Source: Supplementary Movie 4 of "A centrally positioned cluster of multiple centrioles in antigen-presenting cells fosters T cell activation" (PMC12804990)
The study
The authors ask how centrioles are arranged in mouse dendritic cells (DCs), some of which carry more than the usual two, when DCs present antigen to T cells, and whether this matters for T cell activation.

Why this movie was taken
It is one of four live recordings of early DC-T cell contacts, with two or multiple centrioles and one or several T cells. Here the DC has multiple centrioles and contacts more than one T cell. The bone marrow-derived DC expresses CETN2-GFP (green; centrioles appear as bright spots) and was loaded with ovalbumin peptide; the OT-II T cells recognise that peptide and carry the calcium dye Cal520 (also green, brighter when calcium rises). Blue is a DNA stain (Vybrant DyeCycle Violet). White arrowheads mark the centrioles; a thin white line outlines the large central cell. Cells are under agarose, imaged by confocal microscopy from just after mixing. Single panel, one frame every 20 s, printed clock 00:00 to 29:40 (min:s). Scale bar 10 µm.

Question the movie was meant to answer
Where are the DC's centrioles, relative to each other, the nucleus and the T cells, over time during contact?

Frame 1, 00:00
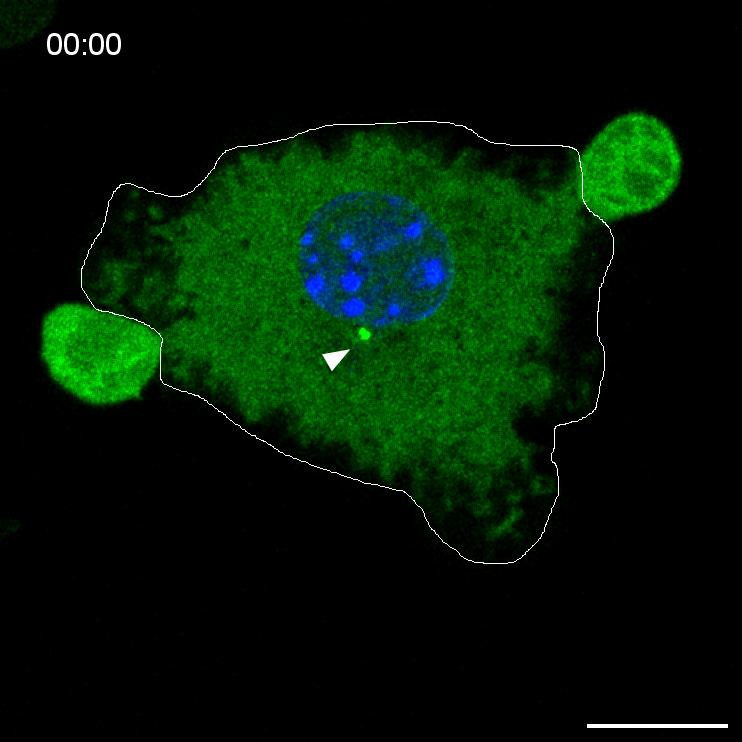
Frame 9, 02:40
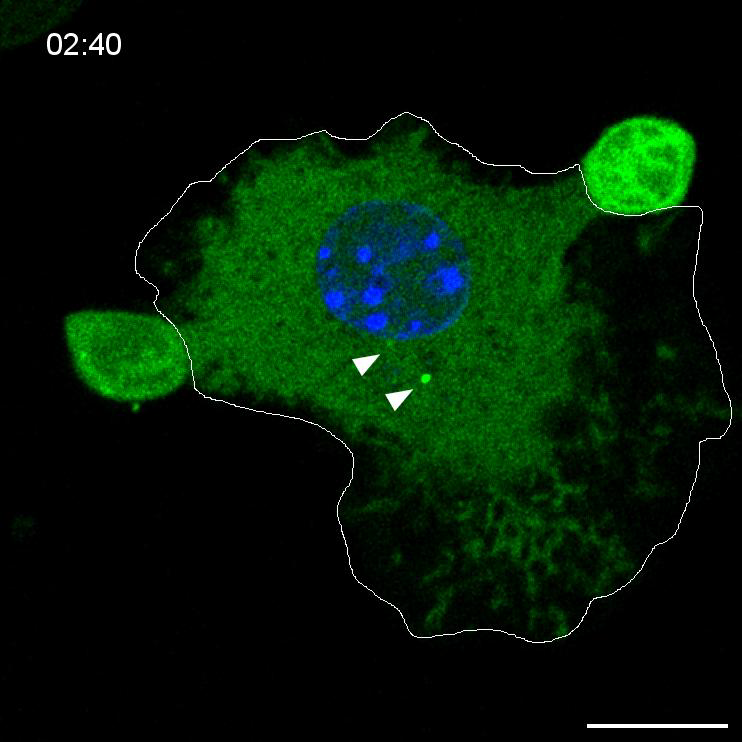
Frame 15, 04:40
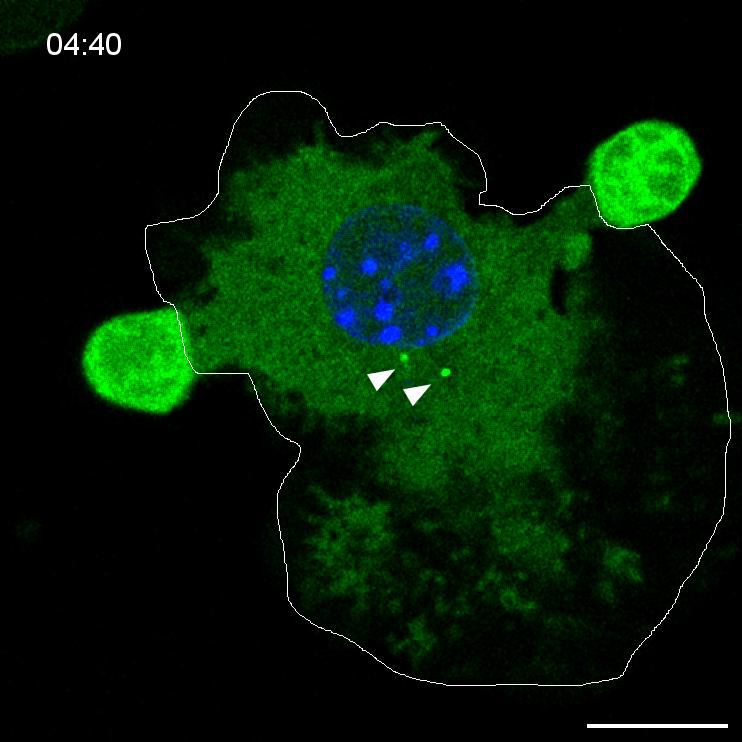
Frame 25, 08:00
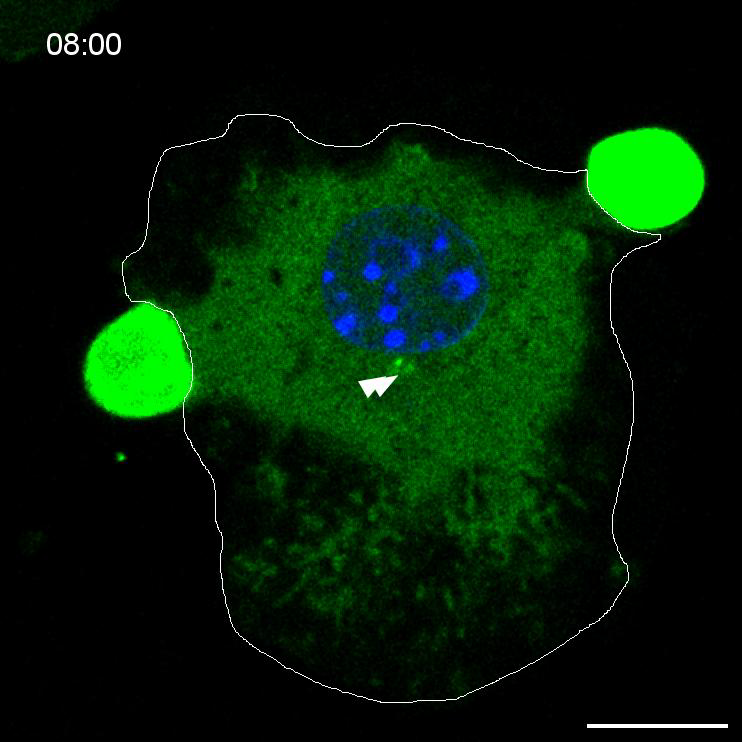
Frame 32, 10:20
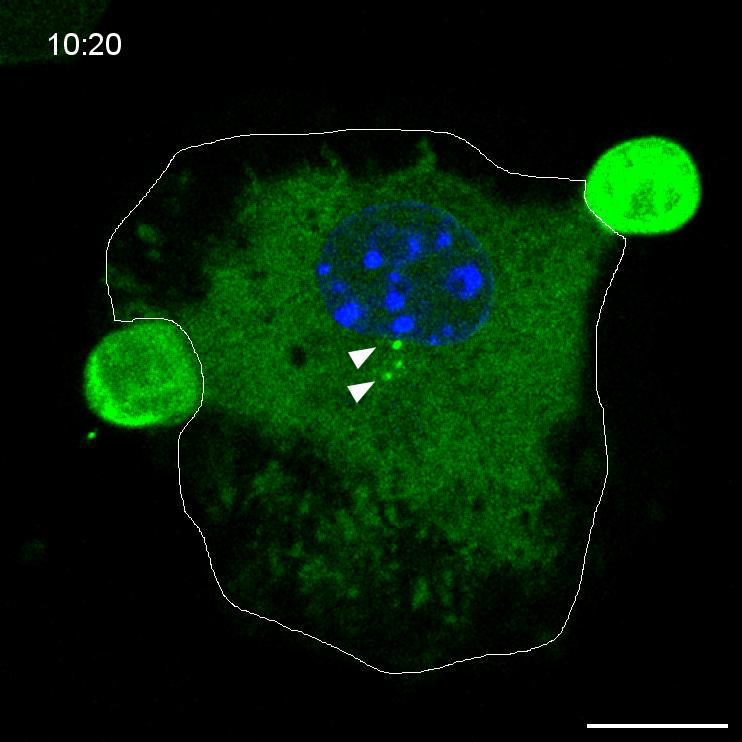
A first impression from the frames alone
Extra centrioles split into groups up to about 4 µm apart, reunite, then reopen within 20-40 s. Seen: one cluster at 00:00, two groups from about 02:00 to 07:20, one focus at 08:20, loosened again by 08:40-09:00, at least three spots by about 10:00. One step covers nearly 2 µm in 20 s. The inner spot stays by the nucleus while the outer one does most of the travelling. Established: cohesion can come from a rootletin-type linker or microtubule motors. Inference: a reversible tether balanced against pulling, with one centriole anchored and others mobile, explains this better than permanent linkage. Depth is not recorded.

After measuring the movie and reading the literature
Extra centrioles part by 4 µm, then rejoin
In one dendritic cell touching two T cells (one excursion, one of four live movies), one extra centriole moved up to about 4 µm from its partner in the imaged plane and came back within some six minutes, a round trip that a start-versus-end measurement cannot register.

What cannot be settled here comes first: no live z-stack is described, and nothing in the movie tests linker, motors, centriole age or dependence on T cells. The claim concerns one excursion in one cell, one of four live movies.

In that cell the cluster comes apart and closes again. Two spots lie within about 1.2 µm until 01:40. At 02:00 one jumps nearly 2 µm in 20 s, then stays 3-4 µm away until about 05:00 and returns by 08:20. The other stays beside the nucleus: in the nuclear frame it strays at most 1.45 µm, against 4.9 µm for the traveller. A two-centriole cell, Movie 2, stays at 0.79-1.25 µm in all 90 frames. The other multi-centriole cell, Movie 3, opens only to about 2.3 µm, with poor focus.

Rotation through the plane is disfavoured: both spots are bright together at about 1, 3.2-4 and 1.5 µm, and spots fade when out of plane. In several middle frames the inner spot is barely above threshold, and a swap of spots at the jump is not excluded.

Part of the first reading fails. The reopening within 20-40 s is largely a third spot. It appears brightly in frame 27 on the other side, while the returned outer spot stays about 1 µm from the inner one. Its earlier dim trace is close to noise. The trio then loosens to 1.9-2.8 µm.

The cause is open. A pull toward a T cell is not favoured: the traveller stays over 17 µm away and parts before the T cells brighten, though it does approach the right-hand one by nearly 4 µm. While the cell spread, the outline centre shifted sideways; in the nine frames measured from 7 to 20 the outer spot lay within 2.8 µm of it, the inner one over 4 µm. But rejoining took the outer spot away from that centre, and the vertical position does not match. Microtubules without an intact linker would fit as well as a reversible tether.

The paper reports unaltered average distances and plots end over start, blind to a round trip; its montage of this cell skips 00:00 to 07:20. It labels distances above roughly 3.2 µm as de-clustering, a range this cell enters and leaves.

Transient splitting and rejoining in interphase is published for human lines (PMC5918241); unlinked centrosomes show a similar range (PMC4441491). What is left as new is one instance in a dendritic cell with extra centrioles: a caveat to a static cluster, not a general rule.

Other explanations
1. Rotation or focus change of a fixed group: about 10%; disfavoured by bright pairs at about 1 and 4 µm, not excluded without depth. Focus does explain blinking and much of the supposed reopening. 2. Identity swap at frame 6-7: about 10%; the outer spot keeps its brightness, nothing remains at its old place and the distance then evolves continuously, but a third centriole does exist. 3. Jitter: does not explain it, since the separation survives nuclear registration. 4. Pull toward a T cell: not favoured; the outer spot never comes closer than about 17.4 µm to the right T cell, and parting begins before both T cells brighten between frames 14 and 16. Against my reading: it does approach that T cell, from 21.2 to 17.4 µm, then recedes to 19.7, and both contacts exist from the start. 5. No intact linker, microtubules alone limiting the distance, as in C-Nap1 knockout cells: not excluded and fits as well as a reversible tether. 6. Onset of mitotic separation: unlikely, as the centrioles reunite.

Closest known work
PMC5918241 (opened in passages) is nearest: centrin-GFP pairs in several human lines split and rejoin, often repeatedly, in interphase as roots disentangle; centrioles reshuffle between forced duplicate pairs. Same phenomenon. Left as new: an instance in a dendritic cell with naturally extra centrioles, during T cell contact, at 20 s sampling (8-24 min between the frames shown there). PMC4441491 (opened in passages): linked RPE1 centrosomes stay at 0.5-1 µm; C-Nap1 knockout ones move back and forth, averaging 2 µm and rarely above 3.5 µm, held by microtubules; similar range, different cause known. PMC9597181 (abstract only): review of linker and KIFC3 cohesion. PMC12804990 (source, opened). Schliwa 1982, splitting in neutrophils, seen only as a reference title. PMC2175166 (Piel 2000) could not be opened; mobile daughter with stationary mother is from memory only.

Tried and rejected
Jitter tested by registering chromocentres: separation persists. First tracking script printed nothing, rerun on a crop. Raw maximum separations include noise peaks, so spots were picked by eye and snapped to detections. Automatic maxima in movies 2 and 3 included false spots; movie 2 was re-measured by following the two brightest spots. Reopening of the same pair at 08:40 set aside in favour of a third spot. Pull toward a T cell not favoured on distance and timing. The cell-centre idea is kept only as a weak lead because the return leg goes against it.

